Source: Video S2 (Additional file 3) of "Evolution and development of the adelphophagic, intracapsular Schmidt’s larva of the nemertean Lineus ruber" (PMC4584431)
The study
The authors describe the development and metamorphosis of the ribbon worm Lineus ruber, whose embryos grow inside egg capsules within a gelatinous egg mass, using live observation, confocal microscopy and gene expression.

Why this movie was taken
It is part of the basic description of reproduction. It shows oviposition in a gravid adult female, collected under stones near Bergen, Norway, and kept in filtered seawater at 14 °C, where females laid spontaneously. The worm is untreated and unstained, so colours are natural: adults are dark red with a lighter head, the pale rounded bodies are the egg material, and the translucent layer is the jelly cover. It is a single view on a dark background, probably through a stereomicroscope (stated for the related photographs, not for the movie). Framing and brightness differ between the first and last frames. No scale bar or clock is visible in those frames, the real time interval is not given, and many frames are repeats.

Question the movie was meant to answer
How does the female lay her eggs, and how do the worm, the eggs and the jelly change in position relative to each other?

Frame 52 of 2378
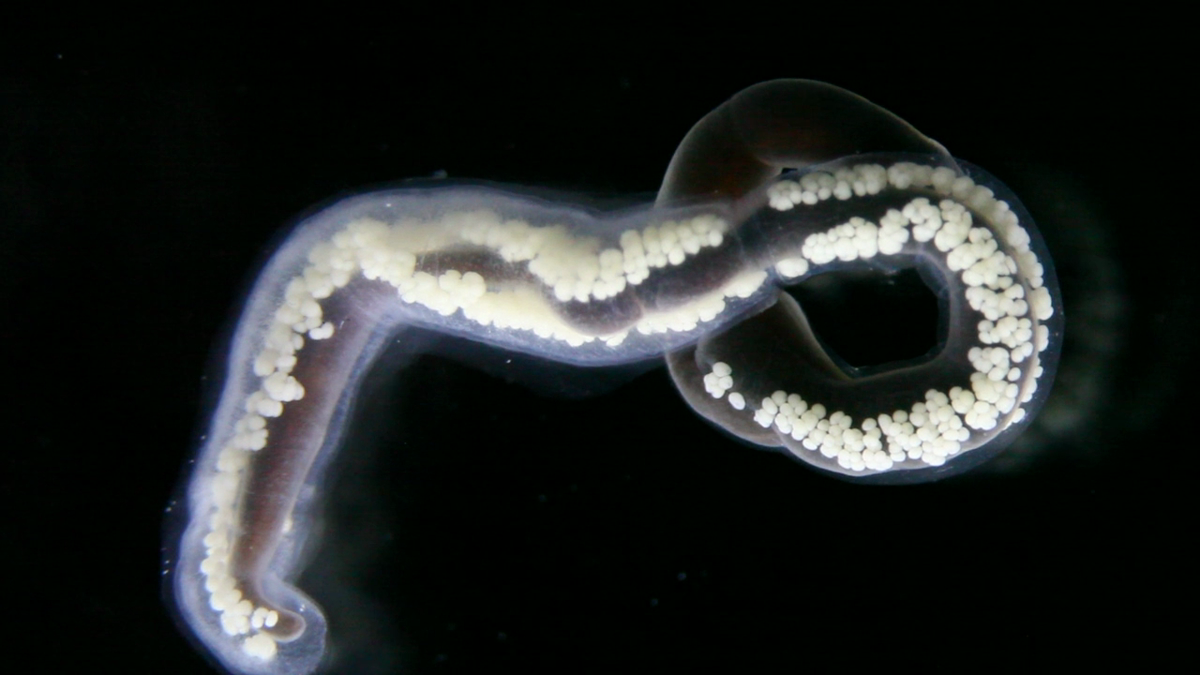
This gravid female *Lineus ruber* is already well into laying: much of her body lies inside a translucent jelly sheath, with pale egg material in lumpy rows along her flanks. Many of these bodies overlap her dark surface or sit between it and the sheath's edge, so they appear to be outside the body wall, though some may still be inside her.

In nemerteans generally, ovaries repeat in series along both sides of the gut, each opening through its own small pore, while epidermal gland cells secrete mucus. That anatomy would let her release eggs along much of her length at once, and it probably explains the paired rows. The jelly presumably comes from her skin glands and holds the eggs together. In this species the embryos develop in capsules within that jelly, where larvae feed on sibling embryos, so laying also packages their food.

One slender end, probably the tail, is curled within the jelly beside the last eggs. Within the loop, a dark stretch carries no visible eggs and may be the forebody, already beyond the egg-bearing region, but the head cannot be identified securely. The movie will test whether she stays with the eggs or slides free, leaving the jelly behind as a finished egg mass.

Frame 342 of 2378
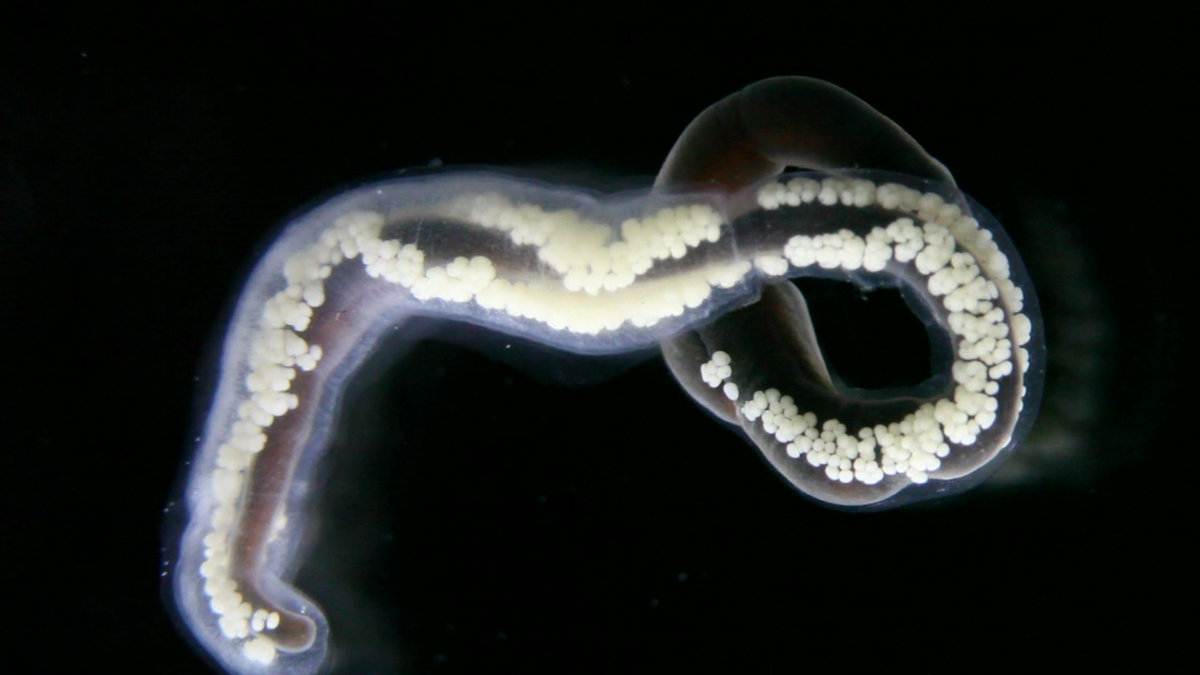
The female is shifting and bending inside her jelly rather than visibly adding eggs. Through the middle of her body, the dark trunk slides sideways beneath the pale rows: it cut across the lower row at first, and that row now runs almost unbroken. Around the loop, her flank bulges further beyond the eggs, most clearly at the end of the interval, while clusters largely keep their neighbours, including the small isolated group at the end of the row.

Movement of the trunk relative to the eggs supports most of them already lying outside the body wall, held together by jelly. Her body-wall muscles probably drive these slow shifts, perhaps loosening her from the sheath, although simple repositioning would look similar. She has not begun to leave: the probable tail stays curled in the jelly.

The egg-free forebody proposed earlier extends beyond the loop, apparently passing beneath the egg-bearing stretch and arching out on the other side. The head remains unidentified.

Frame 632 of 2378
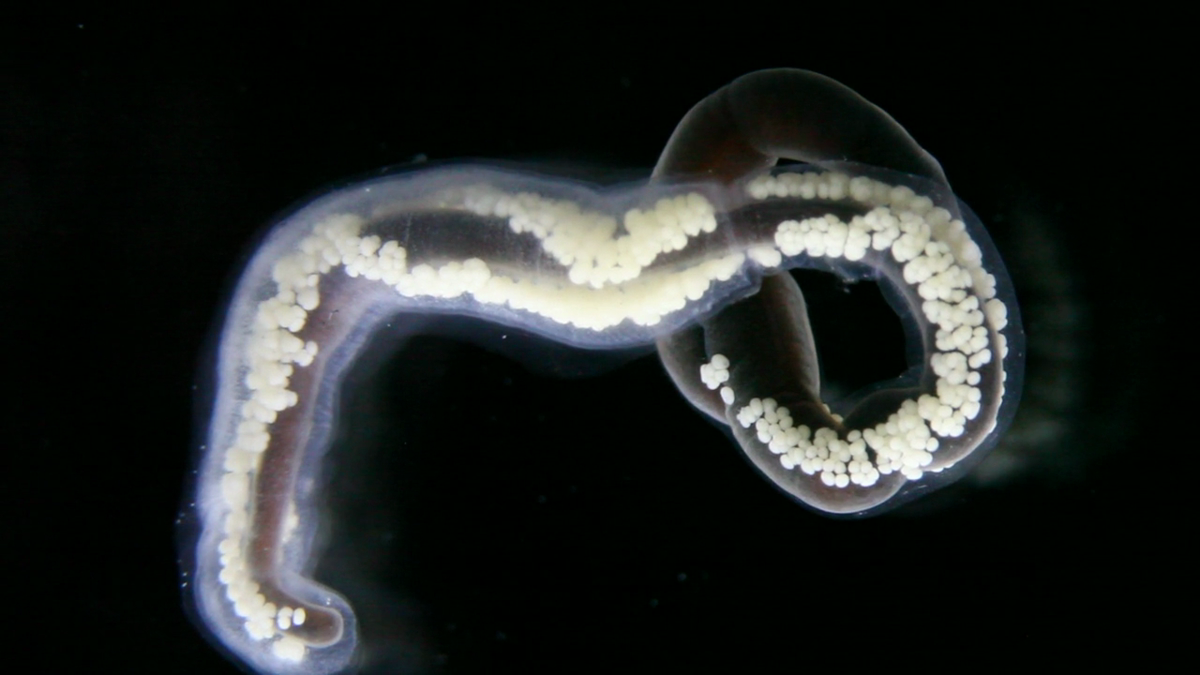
The female keeps flexing inside her jelly, without visibly adding eggs. Midway the shot restarts and runs about twenty times faster, well past where the slower footage had reached, before that footage resumes where it left off. The fast passage shows that her bending is cyclic. Her flank folds until the loop nearly closes, opens out again, and then folds once more, while her trunk swings from one egg row to the other. The probable tail slips back from its curl, leaving a cap of clear jelly, and later returns. Slow contractions of her body-wall muscles probably drive this, and the sheath keeps its form where she withdraws, so she can slide within it, as leaving would require.

Late in the fast passage a pale, blunt tip with a dark core pushes into the loop beside the bend. It may be the lighter head, at the end of the egg-free forebody.

Back at the slower pace, her inner flank folds into a sharp notch. A few eggs then show behind her there: the trunk has uncovered them rather than laid them, and they place eggs on her far side too, between body and jelly.

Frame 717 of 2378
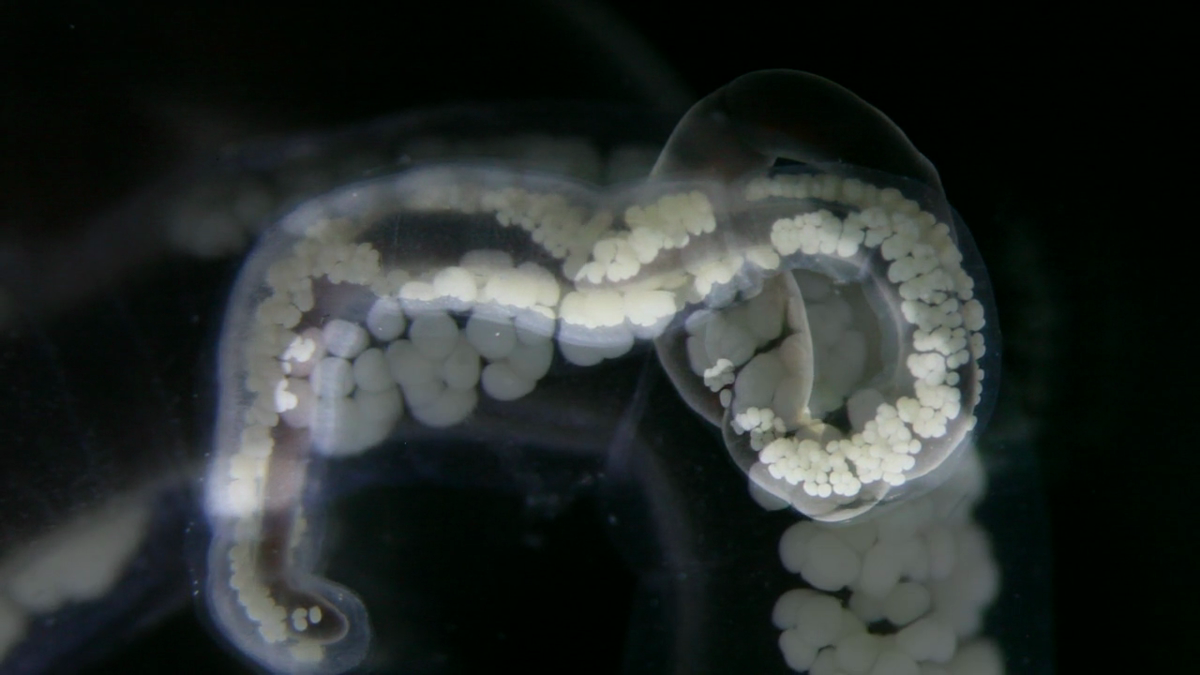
The female is tightening her loop slowly, as her inner flank folds deeper into the notch while her probable tail stays curled in the jelly. The loop's open centre shrinks by roughly 15% before the view changes, yet the egg clusters, including the small isolated group, keep their neighbours, so she shows no clear laying or withdrawal here. Where her flank has folded away, translucent jelly still bridges the notch, and more of the eggs behind her come into view. The jelly therefore need not follow every movement of her body wall, and it holds eggs on both sides of her.

The large, pale rounded bodies that then appear through and beyond her are not newly released or swelling eggs: they fade in across worm and background alike as the movie dissolves into another, apparently closer view. In that view, the egg material is already beginning to resolve into smooth, tightly packed rounded units. Whether each is a single egg or a group sharing a capsule cannot be told yet.

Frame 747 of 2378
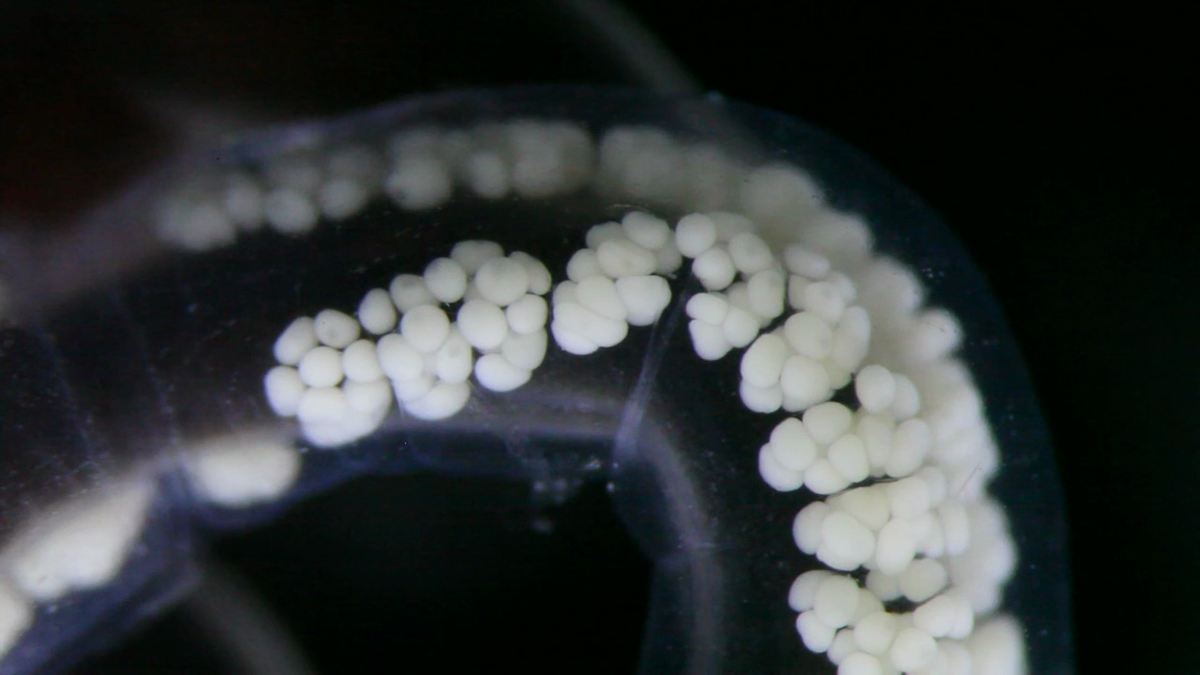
The closer view enlarges the loop of jelly already seen, with the female still inside it. The lone egg at the row's end, the fine strand at the bend and a cluster of specks clinging to the inner edge all match the wider view. Her dark trunk fills the space between the two egg rows, edged along the inner bend by the pale margin of her flank, and blurred stretches of her body lie behind, where the forebody arches beyond the jelly and crosses the loop.

The eggs outside her are held in discrete groups. Several smooth, rounded units press together within each group, and narrow gaps separate it from the next. With no smaller bodies visible inside them, the units are most likely single yolky eggs, and their flattened contacts suggest soft surfaces. Each group may be one ovary's output sharing a capsule, which would suit the serial ovaries and later feeding on siblings, but no capsule wall can be resolved.

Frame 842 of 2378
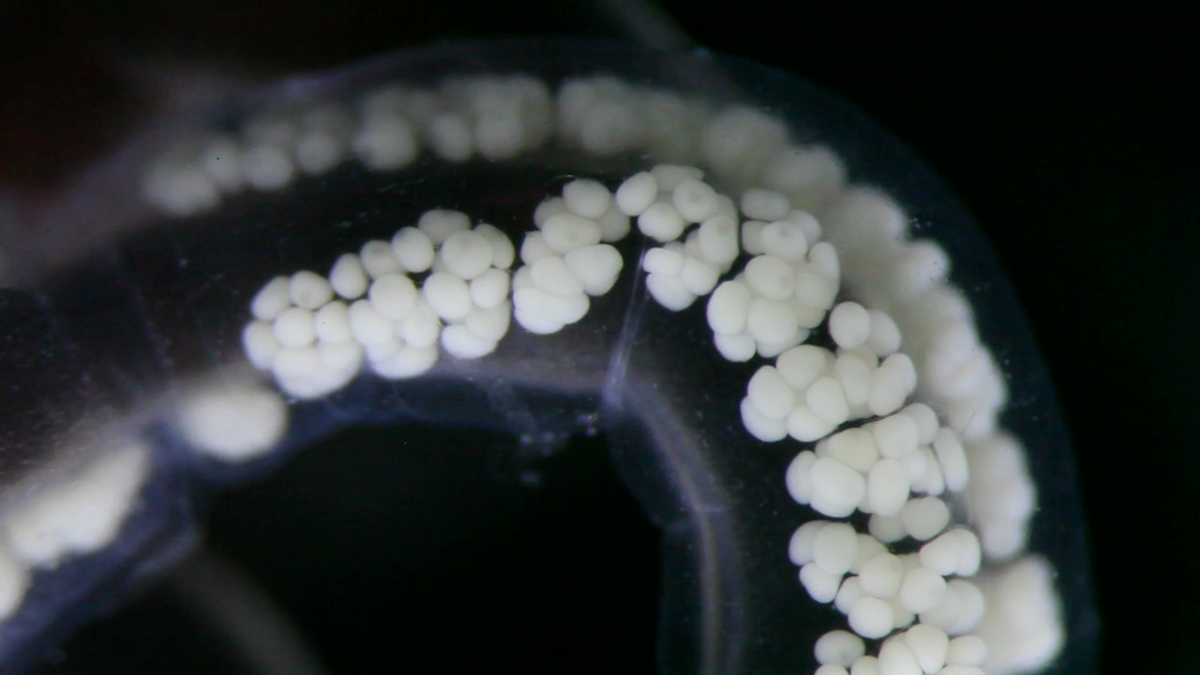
The egg groups slide slowly along the sheath around the female, while every group keeps its members and its neighbours. No eggs are added, and none visibly cleave. The lone egg moves with the specks on the sheath's inner edge, but the groups at the bend draw closer to it by about a tenth, so this is not just a drifting dish or camera. Her trunk, dark between the rows and pale along its flank, is probably bending or shortening inside the tube and carrying the eggs with it.

A fine strand crosses the sheath from its inner edge to the gap between two groups. With fainter transverse lines near the lone egg, which move with it rather than with the trunk, it hints at folds or partitions in the jelly between groups, consistent with separate capsules, but no complete wall is visible.

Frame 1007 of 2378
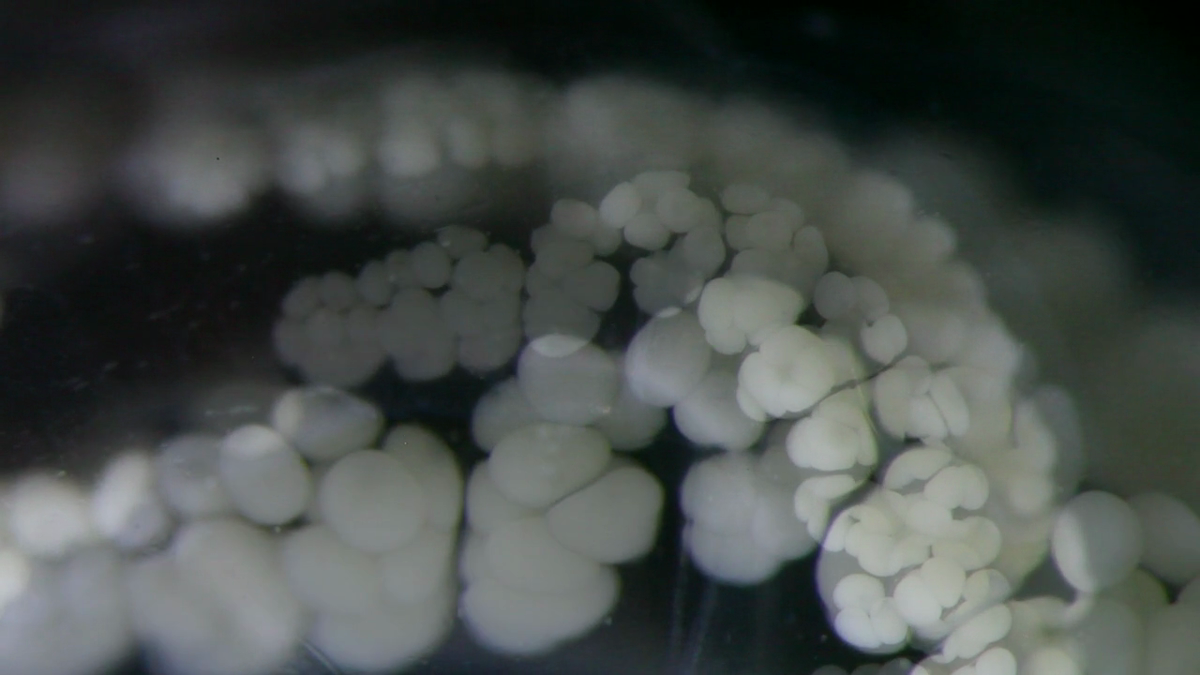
The egg groups keep shifting around the female inside the flexible tube, with no eggs added and no visible cleavage. The groups on the far limb of the bend slide toward its apex more than the lone group moves, while the front row's free end edges back toward the bend. That row therefore looks slightly shorter, its groups more overlapped, though all keep their neighbours. Bending or shortening of the trunk within the tube explains this better than camera drift, since different parts of the mass move by different amounts.

The larger rounded bodies at the end are not swelling eggs: another shot, apparently closer still, is dissolving in, and the overlap makes false crescents and outlines. In this shot, the eggs are pressed broadly against one another, and two adjoining groups face each other across a narrow, nearly straight gap. This suggests that each group is confined by a shared boundary, probably its capsule or surrounding jelly, but the wall itself is still not resolved.

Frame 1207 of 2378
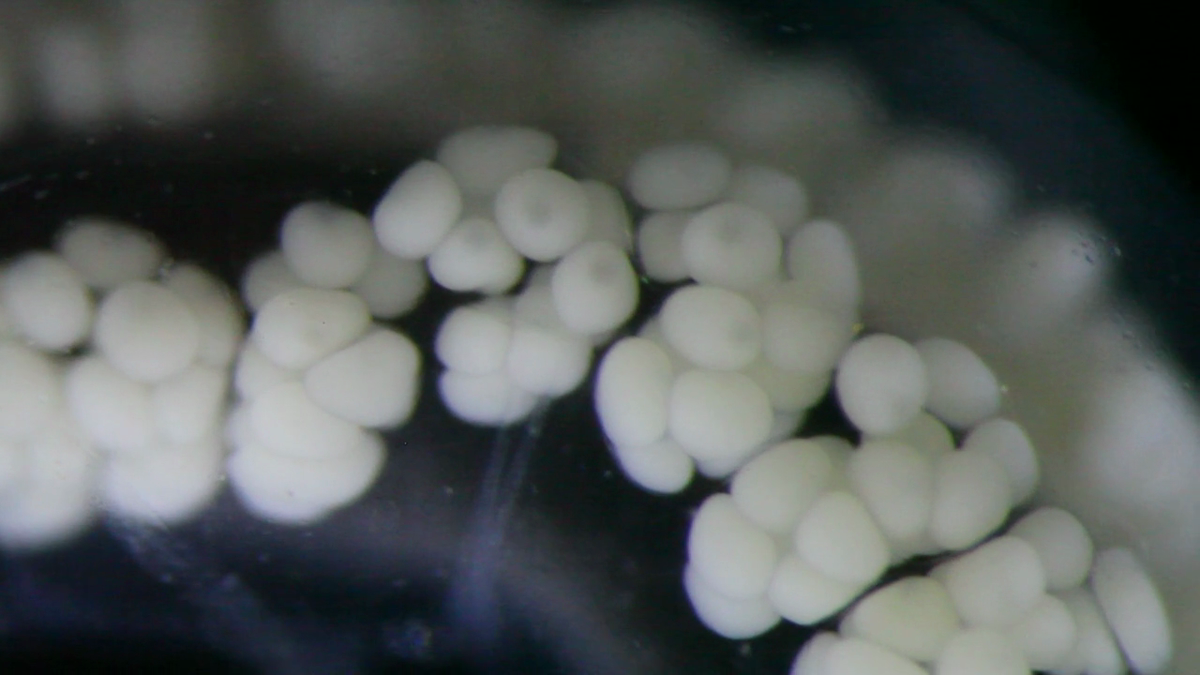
The laid eggs remain whole, with no laying or cleavage visible, while the egg groups slide steadily around the female. Her brownish trunk still lies between the two rows, and the blurred pale margin of her flank runs along the inner side of the bend, so her own movement is the likeliest cause, though a moved dish or camera would add to it. Every group keeps its neighbours and each egg its fit against the next, whether round where free or faceted where pressed. These look like soft, yolky cells held in shared pockets rather than individually in rigid shells.

Several eggs show a small dusky spot that travels with them. This probably marks a specialised region, perhaps the animal pole or the maturing nucleus beneath the surface, although a surface dimple could look similar. Without DNA labelling, neither meiotic stage nor fertilisation can be judged.

Paired fine strands run from one group toward the sheath's inner side and stay attached as it moves. They could outline a capsule's narrow neck, perhaps formed where eggs left a gonopore, or be folds in the jelly.

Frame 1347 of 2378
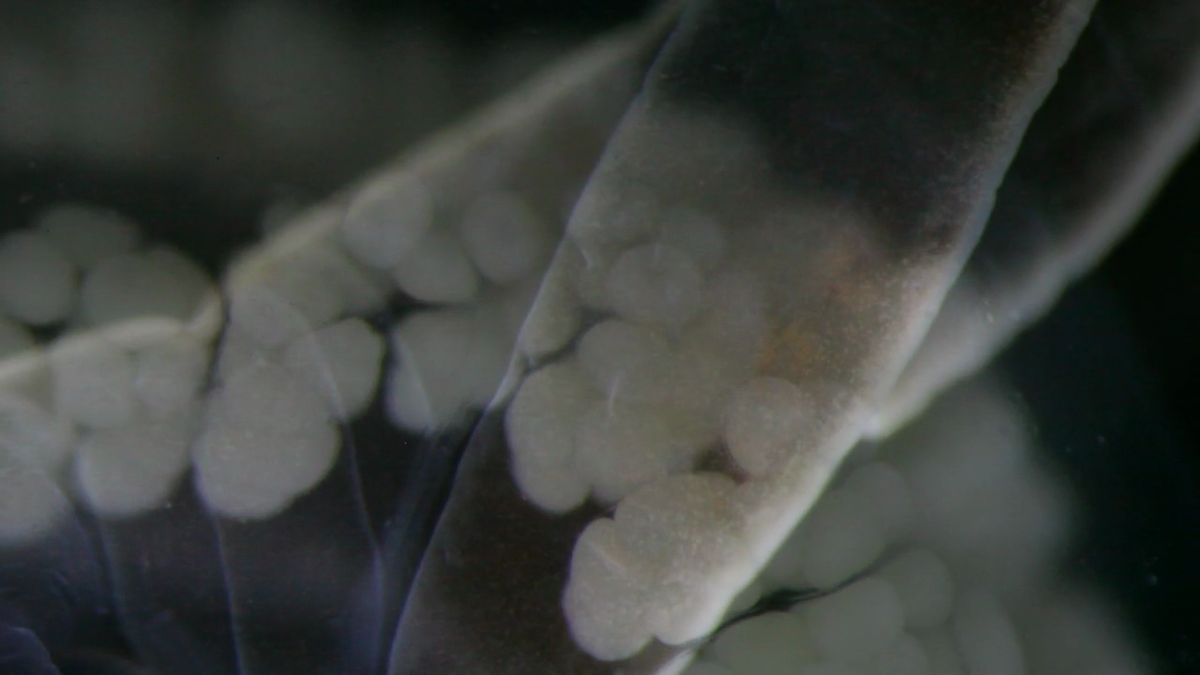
The egg mass keeps bending gently around the female, with no eggs added and no visible cleavage. Groups beyond the bend slide farther than those before it, so the gap beside the strand-bearing group narrows while each group keeps its own eggs. The groups are cohesive units in a pliable jelly that lets them move against one another, which fits separate capsules. The paired strands lean with their group and stay attached, so they are part of the egg mass, though neck or fold remains undecided. The trunk between the rows is the likeliest source of the bending.

The dark bands that then cross the eggs belong to another shot dissolving in. They are overlapping stretches of worm, with pale, finely grained margins that are probably epidermis, where mucus glands would lie. The thin lines across the stretch beneath are creases in its body wall, which suggests that it is contracted. Eggs seen across the trunk are left from the fading shot, so whether she still carries any cannot yet be judged.

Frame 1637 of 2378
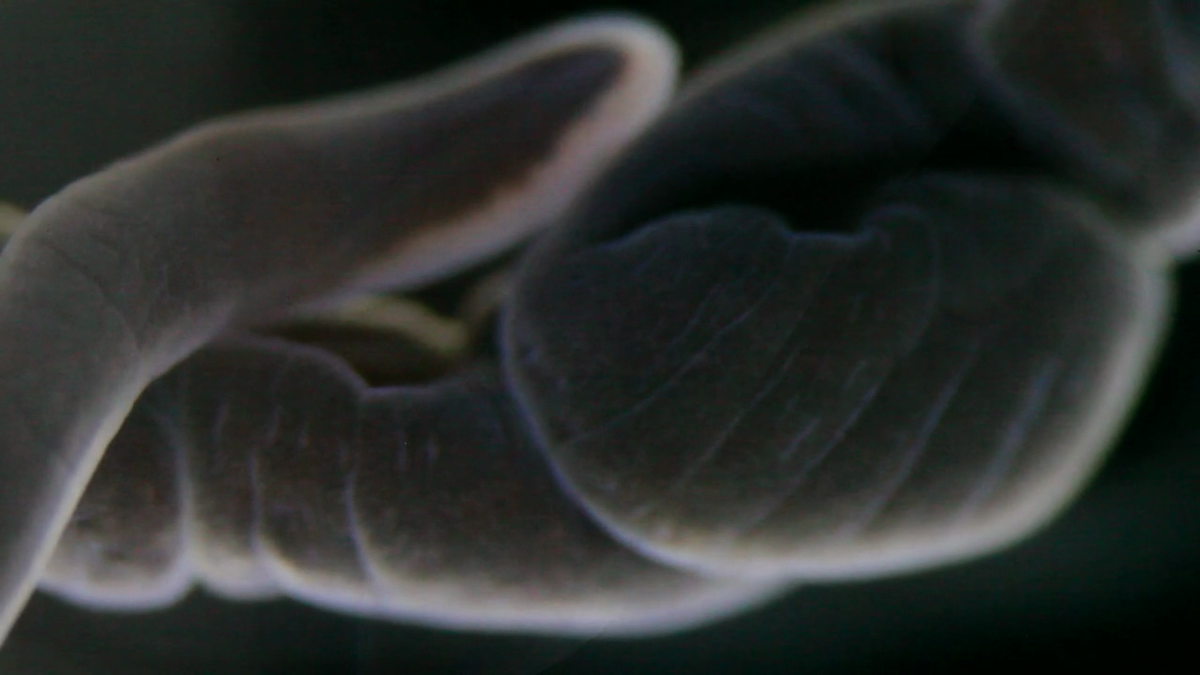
The female is working her body stretches against one another, with no eggs or jelly in this close framing once the earlier shot fades. One blunt end draws back along its own axis until its rounded tip shows, and then almost stops, while the furrowed trunk beneath goes on sliding the other way. The trunk stays creased while the end is smooth, probably because longitudinal muscles shorten the trunk over her incompressible tissues; these wrinkles are not segments. The blunt end shows no cephalic slit, so it may be the tail. Its finely speckled margin fits a glandular epidermis.

The movie then dissolves to the worm thrown into thick, wrinkled loops, with her slender forebody raised beside them. A lengthwise groove opens along it, and the forebody then bends over and swings down toward the loops, ending in a smooth tip with a broad pale rim. The groove is probably a lateral cephalic slit, and the pale rim fits the pigment-free head margin described for adults of this species (PMC8400761), so this is very likely her head, perhaps searching. Because the shots are not continuous, she could be preparing to lay or recovering afterwards.

